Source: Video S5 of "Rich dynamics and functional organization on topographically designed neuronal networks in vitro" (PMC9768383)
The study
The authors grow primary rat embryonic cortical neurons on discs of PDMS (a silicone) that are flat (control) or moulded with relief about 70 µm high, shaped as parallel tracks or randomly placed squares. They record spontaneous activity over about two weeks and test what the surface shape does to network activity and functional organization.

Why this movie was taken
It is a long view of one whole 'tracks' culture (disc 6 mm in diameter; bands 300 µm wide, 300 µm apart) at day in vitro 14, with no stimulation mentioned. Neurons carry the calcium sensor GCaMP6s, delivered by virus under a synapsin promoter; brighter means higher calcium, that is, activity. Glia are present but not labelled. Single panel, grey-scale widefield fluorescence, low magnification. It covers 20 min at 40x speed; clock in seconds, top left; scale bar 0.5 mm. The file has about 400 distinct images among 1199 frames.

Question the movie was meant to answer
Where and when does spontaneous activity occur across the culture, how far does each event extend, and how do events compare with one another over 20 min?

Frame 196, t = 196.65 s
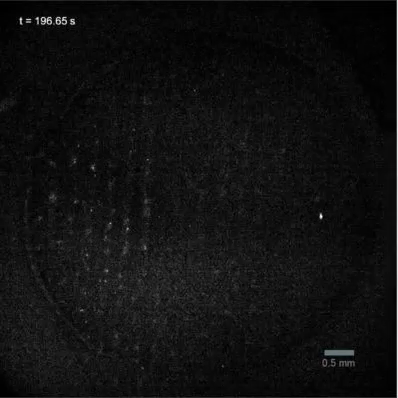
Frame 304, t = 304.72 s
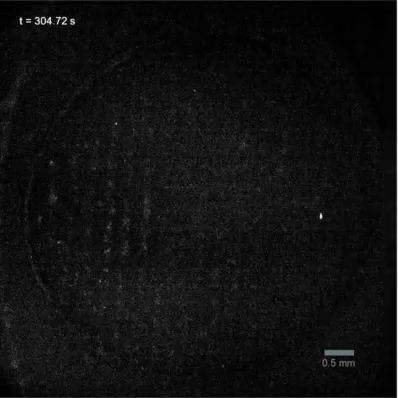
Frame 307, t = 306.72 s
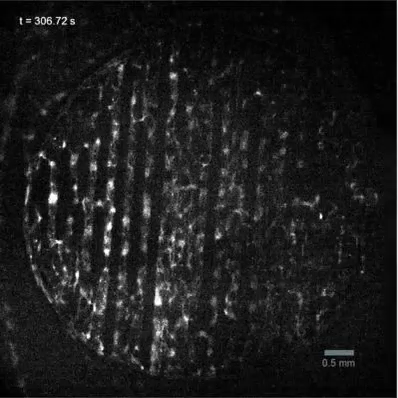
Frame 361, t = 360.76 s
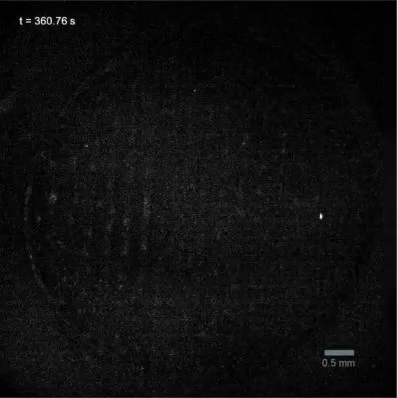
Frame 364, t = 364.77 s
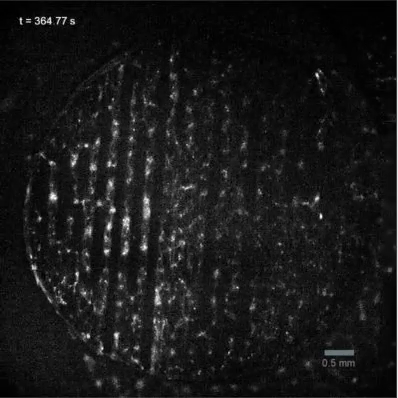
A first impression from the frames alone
The border coincides with a change in tissue architecture: a mesh-like strip without clear rows that can act as its own module. Seen: at 172.63, 272.70, 306.72 and 558.90 s neurons in this strip form loops and a net with crosswise strands. Both neighbouring sides instead form separate rows about 0.3 mm apart with dark gaps. The strip can fire strongly and keep the last glow (1131-1135 s). Per the notes it also burst almost alone at 1165.33 s. The notes treat it as part of the far half. Inference: here cells may bridge the relief or the relief may be faulty, giving a densely interconnected middle module bounded by two weak links. This would tie functional grouping to local anatomy and not only to the nominal pattern.

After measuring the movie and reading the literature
Filled grooves join neuron rows; empty grooves divide
In one track-patterned neuron culture, neighbouring rows of cells tend to fire together where the groove between them is filled with active cells and separately where it is nearly empty, and a mesh-like strip is where two grooves in a row are filled.

Not testable here: whether cells in the grooves are the physical bridge, and whether this holds in a second culture. Everything below is one disc.

Neurons on this grooved disc mostly form rows about 0.32 mm apart with dark gaps. The first reader noticed a strip, just right of the border rows, that looks like a net and may act alone. The net is real: its two inner gaps reach 0.85 and 0.83 of the brightness of adjacent rows, against 0.37-0.74 for 10 of the other 11 gaps, with loops and cross-strands. Two corrections: weak rows persist in phase with the mould lattice, a mild argument against missing relief; and the far right has filled gaps too, one at 0.94.

The strip is a module only in part. Its left edge is weak (rows share 29 of 48 bursts), but its right edge is not (30 of 38), and the next weak link lies at u=54 (22 of 34). Clustering returns a unit wider than the net. It scored alone in 1 of 65 peaks, marginally; at 1165.33 s two border rows followed 2 s later.

A simpler rule fits better. The three emptiest of 13 gaps are the three least shared, and two of them lie between clean rows. Filling and burst sharing rise together (rho 0.69-0.82 by threshold), also when filling comes from one half of the movie and sharing from the other (0.64-0.87), with row brightness held constant (0.80), and without the strip's two gaps (0.82). Gap pixels were excluded from the firing signal. Against it: right of u=65, three gaps with quite different filling share about equally (0.76-0.79), and the strip's right edge is shared more than its filling suggests. Filling counts active cells only. I infer that cells in a groove couple the rows beside it, but patchy density could drive both.

The paper already plots the functional half: Fig 5A has a middle module with nearly these borders, and Fig S3 a pink module over this strip with a snapshot of it lit. Its Limitations section says grooves were often unoccupied, points to the Fig 1 tracks image, and says density fluctuations amplified front variability. What I did not find there (all main figures, S1-S3 opened), or in the papers searched, is the gap-by-gap association. Conditional spread of bursts between connected clusters is known. Brightfield or staining of this disc, and the other four tracks cultures, would settle it.

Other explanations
1. The mesh strip is its own module bounded by two weak links (reader). For: weak left border (29 of 48 shared). Against: right edge shares 30 of 38, S-E correlation 0.69, functional cluster extends to u about +41, strip alone in 1 of 65 peaks. For in part: paper's pink module in Fig S3 is densest on the strip. 15%.
2. Uneven cell density drives both filling and co-firing without bridging in the gap itself. For: authors report uneven occupancy. Against: partial rho given row brightness stays 0.80, and row brightness alone goes the other way (-0.39), but brightness is not density. 30%.
3. Faulty or missing relief in the strip. Against: residual rows in phase with the lattice and the authors draw bottom bands across this strip in Fig 1B. No profilometry. 10% as a contributor.
4. Optical: scattered light fills gaps and fakes sharing. Against: gap pixels excluded, discrete cells resolved in the gaps, brighter rows on the left keep dark gaps. 5%.
Rivals 3 and 1 can coexist with the association, so figures do not sum to one.

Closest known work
Nearest, opened: PMC9768383 (source): same modules, same culture, and the general statement that uneven occupancy amplifies front variability. New here is only the gap-by-gap association (13 gaps, 1 culture). Opened in passages: PMC12339894, same substrate type; empty areas from uneven coating and aggregates that ignore topography; no mapping to module borders seen. PMC6783273: clustering of rat cortical neurons shapes modularity on flat dishes; same principle, no relief. PMC4841573: bursts between connected clusters are confined or spread, with propagation conditional on burst strength; same kind of gating, designed clusters. PMC7488194 (abstract opening only): simulated obstacles shape connectivity. A further search on gap crossing gave nothing closer.

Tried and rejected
First lattice fit failed with NaN from an out-of-disc column, redone. Louvain unavailable. A plotting error ended a check after its kymograph. The strip as a third community with its own two borders was rejected. A hand-worked rho of 0.83 from checks was replaced by the scripted test with gap pixels excluded. Bleaching and display scaling do not explain fill, a ratio of neighbouring pixels in the same frames. The rule was not supported right of u=65 (3 gaps).

